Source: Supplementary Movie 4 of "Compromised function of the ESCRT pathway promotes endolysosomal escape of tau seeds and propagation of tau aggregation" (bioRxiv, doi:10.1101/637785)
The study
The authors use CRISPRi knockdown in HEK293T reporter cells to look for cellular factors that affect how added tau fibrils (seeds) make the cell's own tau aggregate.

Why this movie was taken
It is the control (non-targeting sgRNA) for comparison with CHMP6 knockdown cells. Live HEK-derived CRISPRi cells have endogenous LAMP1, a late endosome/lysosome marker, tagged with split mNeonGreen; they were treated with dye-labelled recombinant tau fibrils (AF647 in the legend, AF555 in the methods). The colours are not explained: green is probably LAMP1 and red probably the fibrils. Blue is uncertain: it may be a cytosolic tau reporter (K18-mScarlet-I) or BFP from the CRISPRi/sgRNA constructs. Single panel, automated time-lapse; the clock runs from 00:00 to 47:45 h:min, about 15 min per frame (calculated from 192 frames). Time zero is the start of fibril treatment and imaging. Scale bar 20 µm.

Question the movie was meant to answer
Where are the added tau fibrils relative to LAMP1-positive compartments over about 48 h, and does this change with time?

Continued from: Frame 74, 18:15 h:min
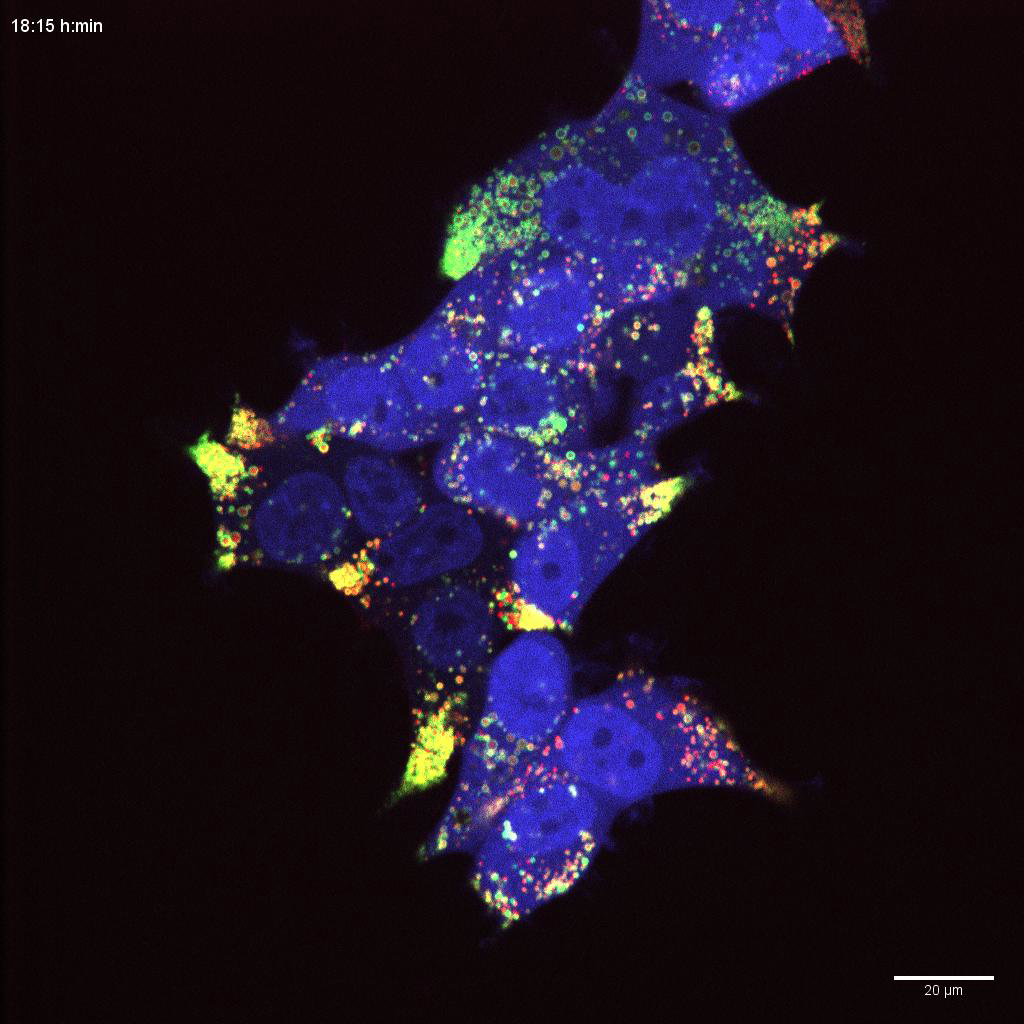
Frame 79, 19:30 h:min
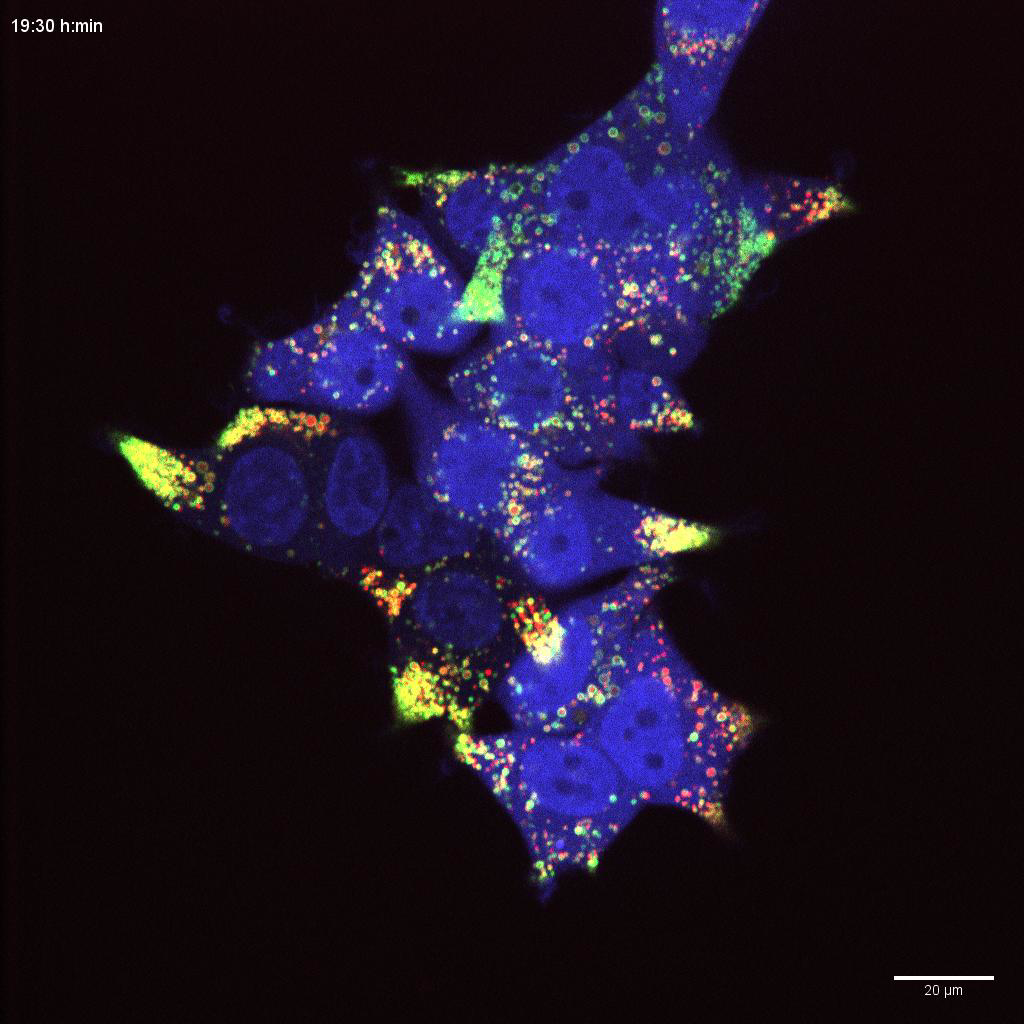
The cells still keep tau fibrils in LAMP1-positive organelles while contacts between cells open and re-form around them. The border cluster in the cell with little third label stretched downward, compacted, then from 19:00 pushed over or under its neighbour. It now coincides with that neighbour's third label, probably because the two cells overlap in depth rather than through organelle transfer or tau inclusion formation.

In the right-hand protrusion, the loaded cluster thinned around 18:45 and was dense again by 19:00. Such quick refilling fits motor-driven transport or cell-shape change, although movement through the focal plane could contribute.

The top cell's fibril-poor LAMP1 cluster spread, regrouped and now forms a wedge between cells. Opposite, fibril-poor and fibril-loaded organelles have separated, the latter in their own process, which favours a cell border over slow mixing. The lower group briefly loosened, then reconnected. The triple-signal spots there are less obvious, weakening the case for stable inclusions.

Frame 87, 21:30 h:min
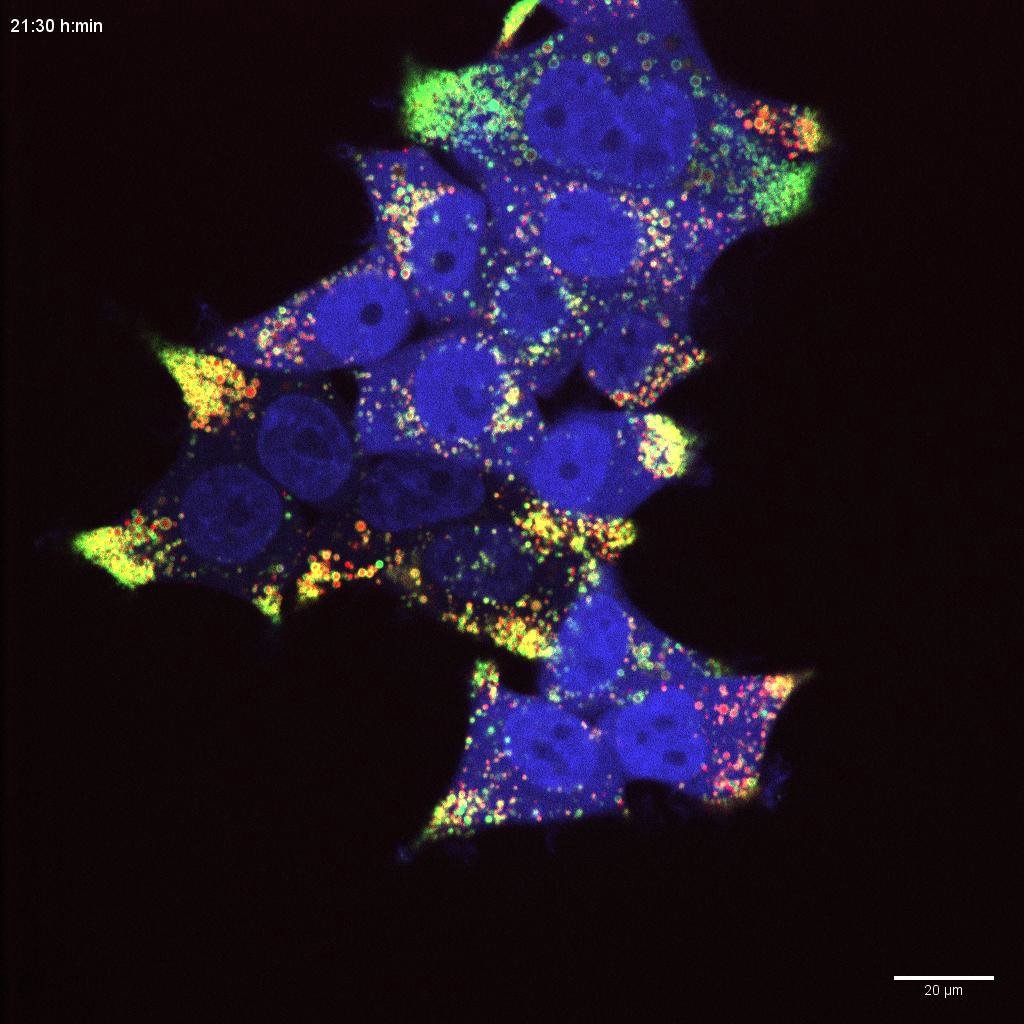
The cells still hold tau fibrils in LAMP1-positive organelles, and the border cluster now shows that its overlap with the neighbour was temporary. It drew out into a thin streak over or under that neighbour by 20:15, shortened to a compact knot by 20:45, and by 21:30 lay along its own cell's margin. The third-label overlap vanished with it and no obvious cluster stayed behind, which strengthens the case for an extension overlapping in depth, against bulk organelle transfer or a tau inclusion.

The top cell dispersed its fibril-poor LAMP1 wedge around 20:15 and then packed organelles into two opposite corners by 21:30. Some larger rings between them enclose fibril signal while the corner organelles show little, so this cell probably has organelles that rarely meet incoming cargo; degradation or strong LAMP1 masking weak fibril signal could look similar.

In the lower group, the fibril-rich cell partly detached around 20:15 and rejoined by 20:30, its load retained. The third label remains without clear inclusions.

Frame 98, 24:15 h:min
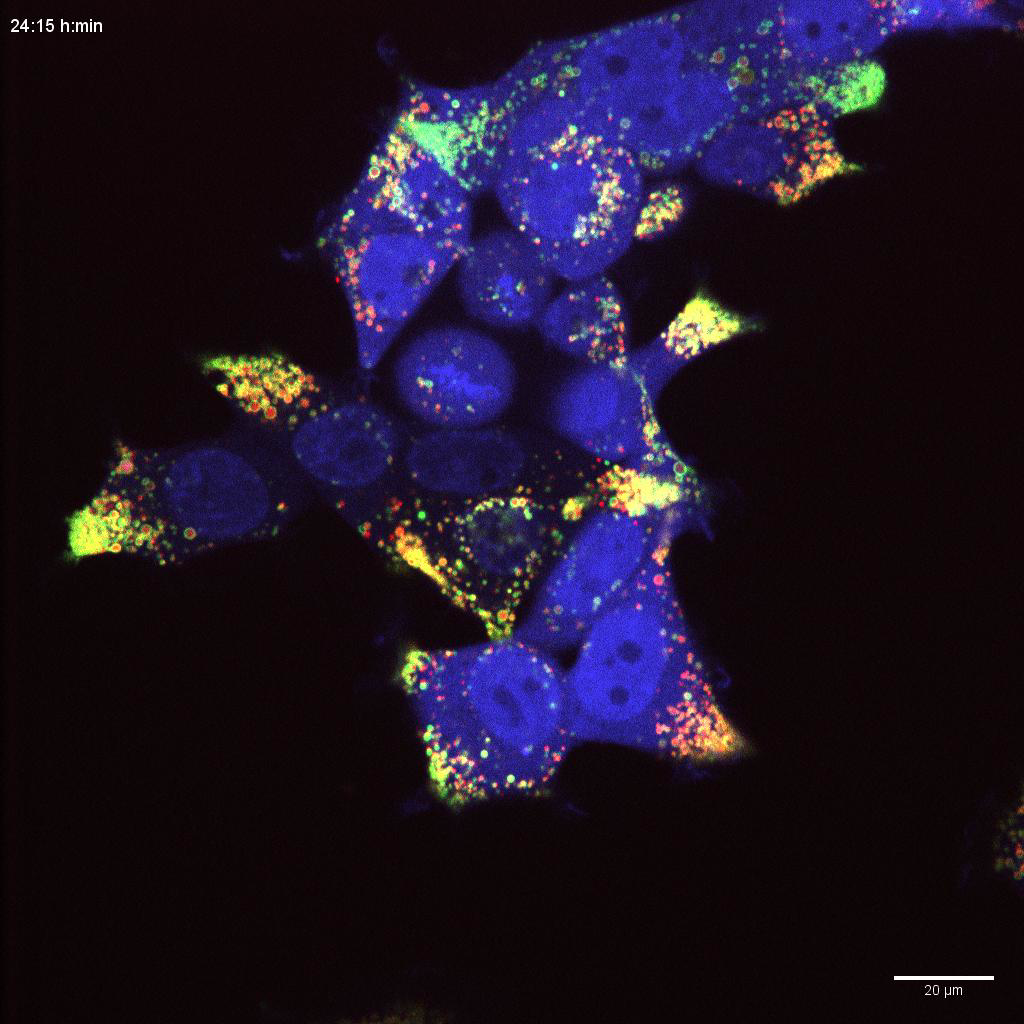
At least one cell in the middle of the group has entered mitosis with its endocytosed fibrils still aboard. It drew in its edges around 23:00 and was round by 23:15, with its third label already condensed into a bright compact patch. That patch now forms an irregular bar resembling aligned chromosomes, with no division yet, about an hour after rounding. A smaller neighbour above it rounded by 23:45 around a similar bar, so it is probably mitotic too. Both have scattered LAMP1 and fibril puncta instead of edge clusters, consistent with cytoskeletal remodelling.

This chromosome-like enrichment, with the nuclear signal and the bar seen at 16:45, suggests that the third label is, or includes, a chromatin-associated signal such as a CRISPRi BFP construct, making its lack of inclusions weak evidence about tau.

At the top right, the fibril-loaded cluster now clearly sits in a cell with its own nucleus, separate from its fibril-poor neighbour, supporting a cell border. Elsewhere, loaded LAMP1 clusters persist despite stretching and regrouping.

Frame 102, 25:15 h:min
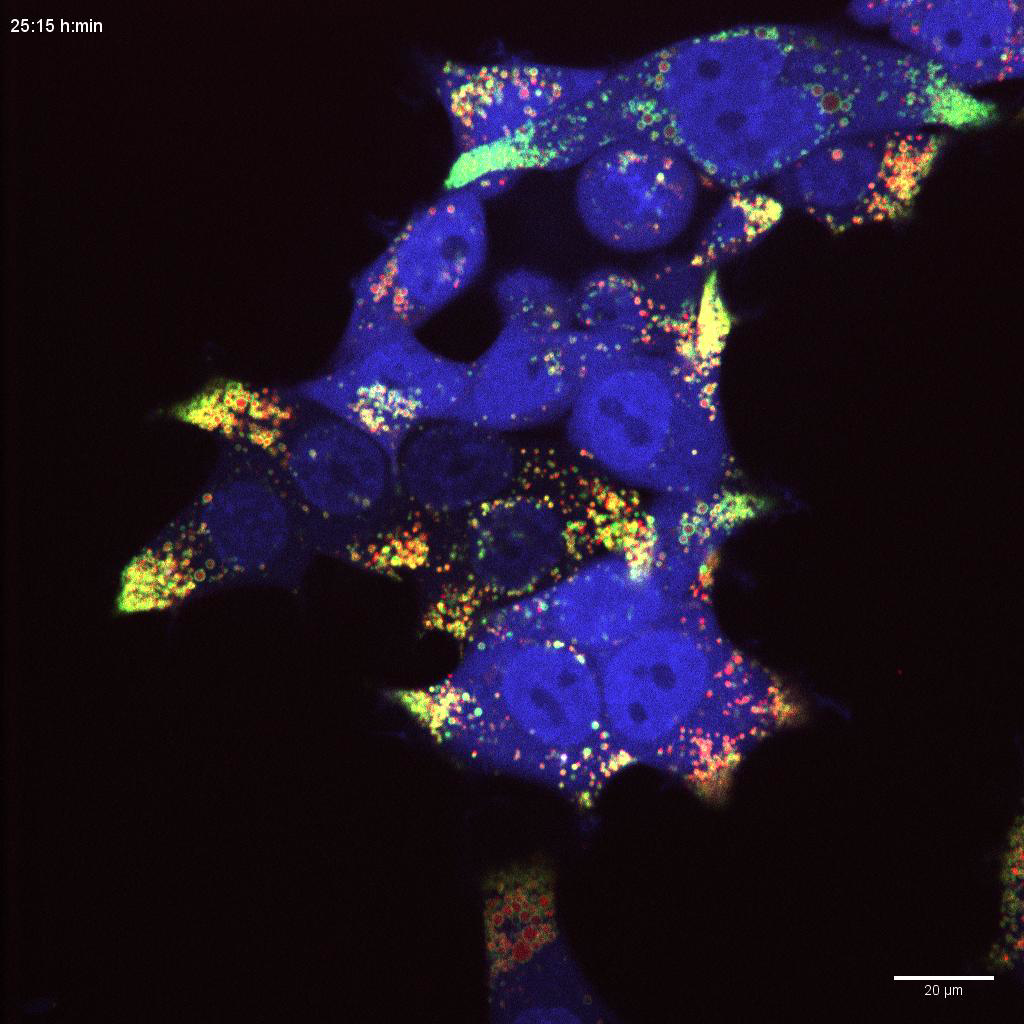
The cell that had aligned its chromosomes has divided and passed fibril-loaded LAMP1 organelles to both daughters, so mitosis spreads the fibril load without releasing it visibly into the cytosol. By 24:30 a furrow separated two lobes, each with its own chromatin-like third-label patch and loaded puncta. By 24:45 the daughters were separate, and they have since flattened. The left one has gathered its organelles into a cluster while the right shows few; inheritance may be uneven, as expected if organelles partition by chance, but a single plane could miss some.

The smaller round neighbour probably divided too: two dim bodies stood in its place at 25:00. A larger cell above rounded by 24:30 and is still round, with irregular condensed-looking chromatin, strengthening the chromatin-associated reading of the third label.

A cell migrating in from below carries large LAMP1 rings filled with fibril signal, showing that heavy lumenal retention extends beyond this group.

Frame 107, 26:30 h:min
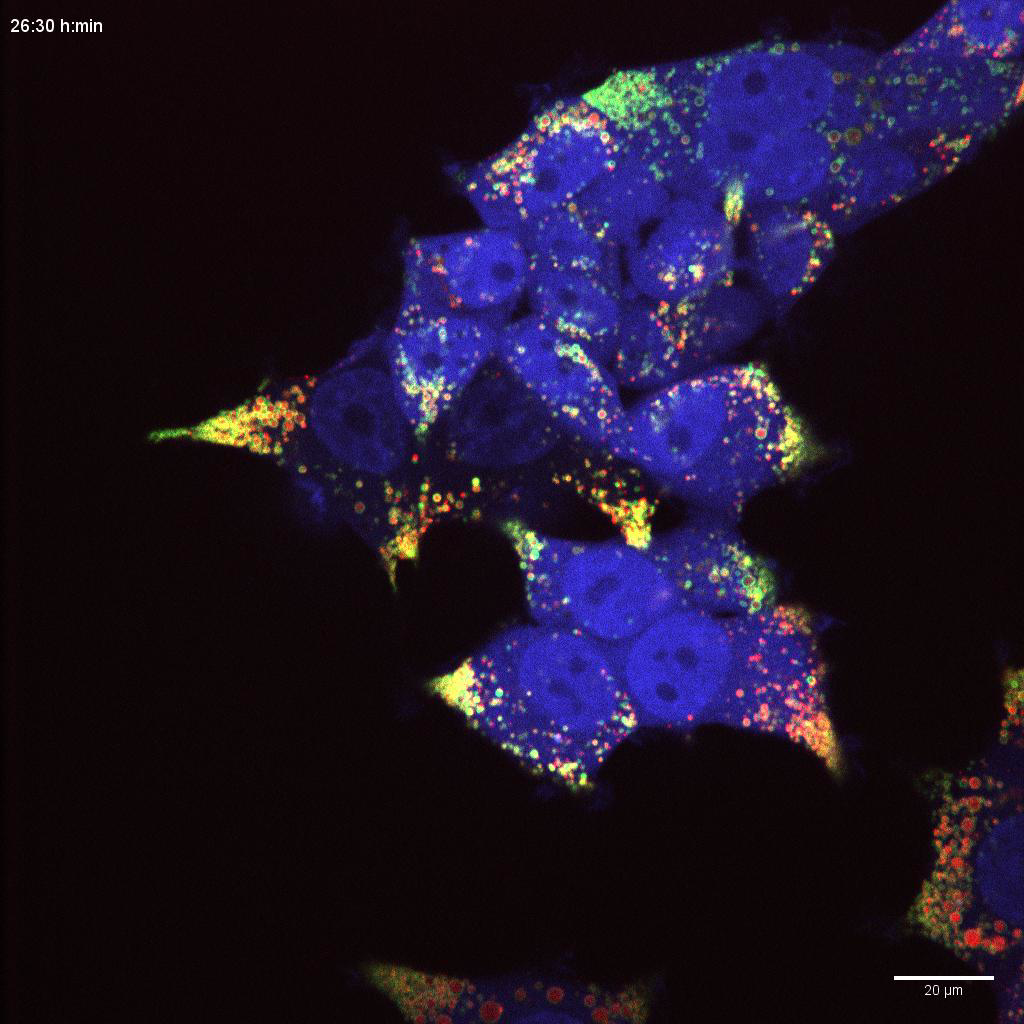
The cells are returning from mitosis to ordinary growth with their fibril-loaded LAMP1 organelles intact. The two clear daughters have spread, with nucleolus-like gaps visible again in their nuclei. The right daughter now shows an arc of loaded organelles beside its nucleus, so its apparent shortage earlier was probably a sampling effect of the single plane, weakening the case for uneven inheritance. The larger round cell held a chromosome-like bar at 25:45 to 26:00, with a transient organelle cluster beside it. By 26:30 a smaller rounded body and a smooth, third-labelled neighbour occupied its place, so it probably divided too.

Among the cells with little third label, the leftmost showed clumped chromatin by 25:45 and was round around a compact bright patch at 26:00, so it probably entered mitosis and is lifting out of the plane. A lower central cell lost its visible nucleus by 26:30, and a gap opened there; two other weakly labelled nuclei stay in view. Missing puncta in these places are not evidence of degradation.

Another well-loaded cell has entered from the right. Like the one below, it carries enlarged, fibril-filled organelles with LAMP1 rims, consistent with continued accumulation or fusion.

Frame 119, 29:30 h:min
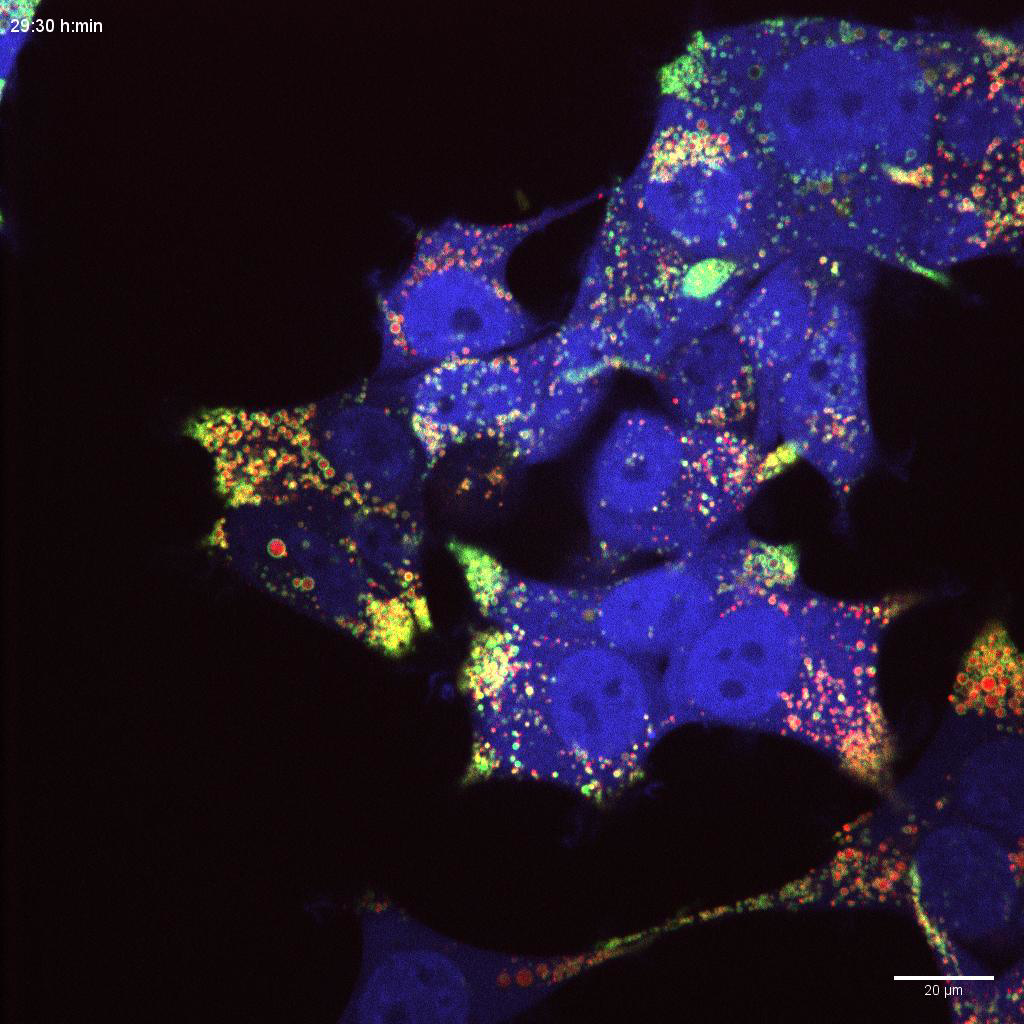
The cells continue to retain fibrils in LAMP1-positive organelles, and cell movement is now stretching that compartment along thin processes. Between the two heavily loaded cells below the group, a tether seen by 28:00 has thinned and carries LAMP1 and fibril signal along its length. Microtubules probably guide organelles there; transfer between cells is not shown.

In the chain, a loaded cluster packed at one cell's tip until 28:30 has since loosened into separate puncta, leaving a small knot, so clustering is reversible without obvious fibril loss. Mid-group, a compact, fibril-poor LAMP1 patch formed after 29:00, perhaps an extension wedged between neighbours.

Of the two weakly labelled nuclei that stayed in view, the central one faded from 28:00 as its cell contracted into a dim round body that still holds a few fibril puncta, perhaps rounding partly out of focus. A weakly labelled cell spread into view below its neighbour by 29:30, and could be the leftmost cell that rounded at 26:00 or a daughter of it. It holds a large LAMP1 ring, about 3.5 µm across, filled with fibril signal. The third label shows no clear inclusions.

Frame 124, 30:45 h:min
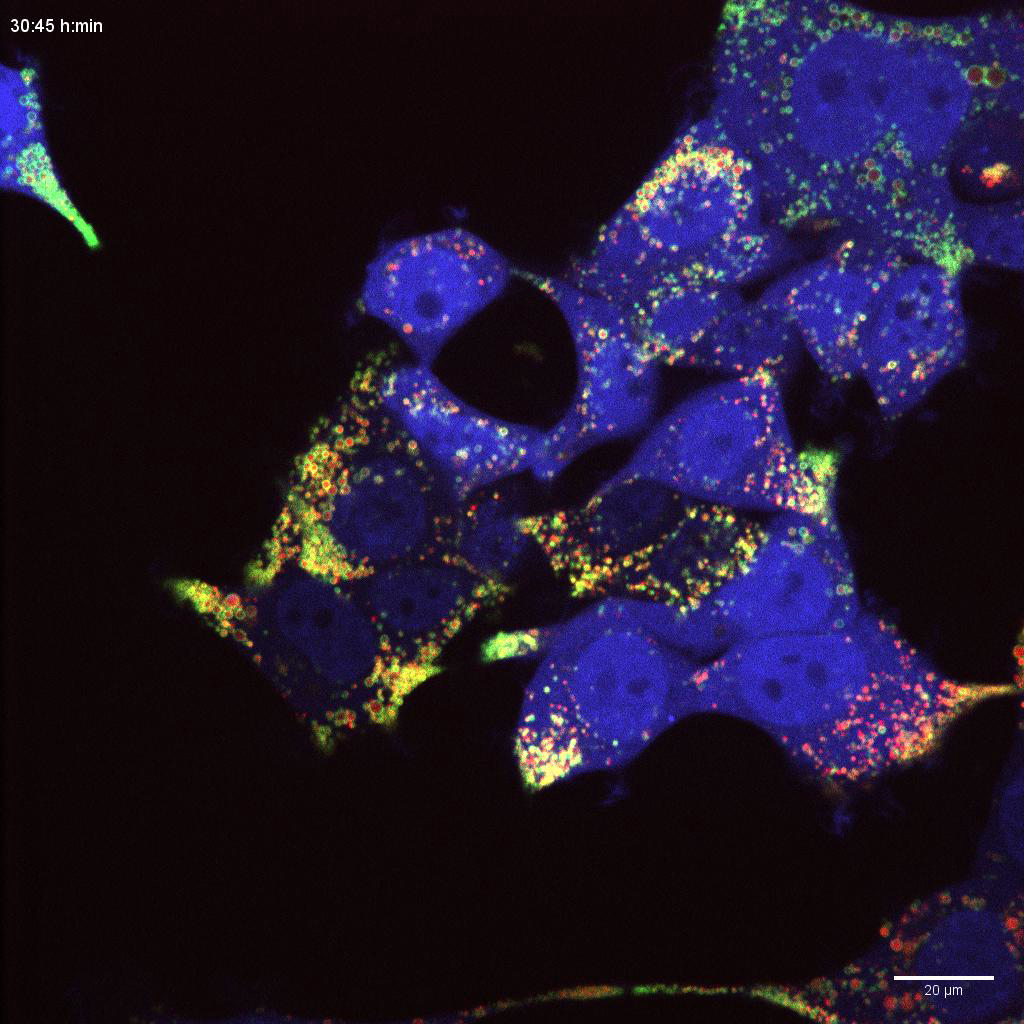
The rounded central cell has passed through mitosis with fibrils still in its LAMP1-positive organelles. By 29:45 its third label was condensed into a bar, with loaded puncta gathered beside it. The bar persisted to 30:30, even as the cell settled and widened, and by 30:45 it was gone, with a small nucleus-like body in weakly labelled, spread cytoplasm. A heavily loaded cell alongside was already visible at 30:00, before the bar dissolved, so it is not a daughter; a second daughter is not yet in view. A fibril-loaded cell at the upper right contracted from 30:15, drawing its fibril signal into a compact centre, perhaps an early stage of rounding.

The large fibril-filled LAMP1 ring in the lower weakly labelled cell moved to its edge by 30:00 and into a new protrusion by 30:30, so even enlarged organelles are repositioned without obvious loss of cargo.

The mid-group fibril-poor patch dispersed within 15 minutes, and a similar one re-formed nearby at 30:00 before spreading again. The uppermost cell has a few enlarged, fibril-containing rings among mostly fibril-poor ones. The long tether thinned further but still carries both signals.

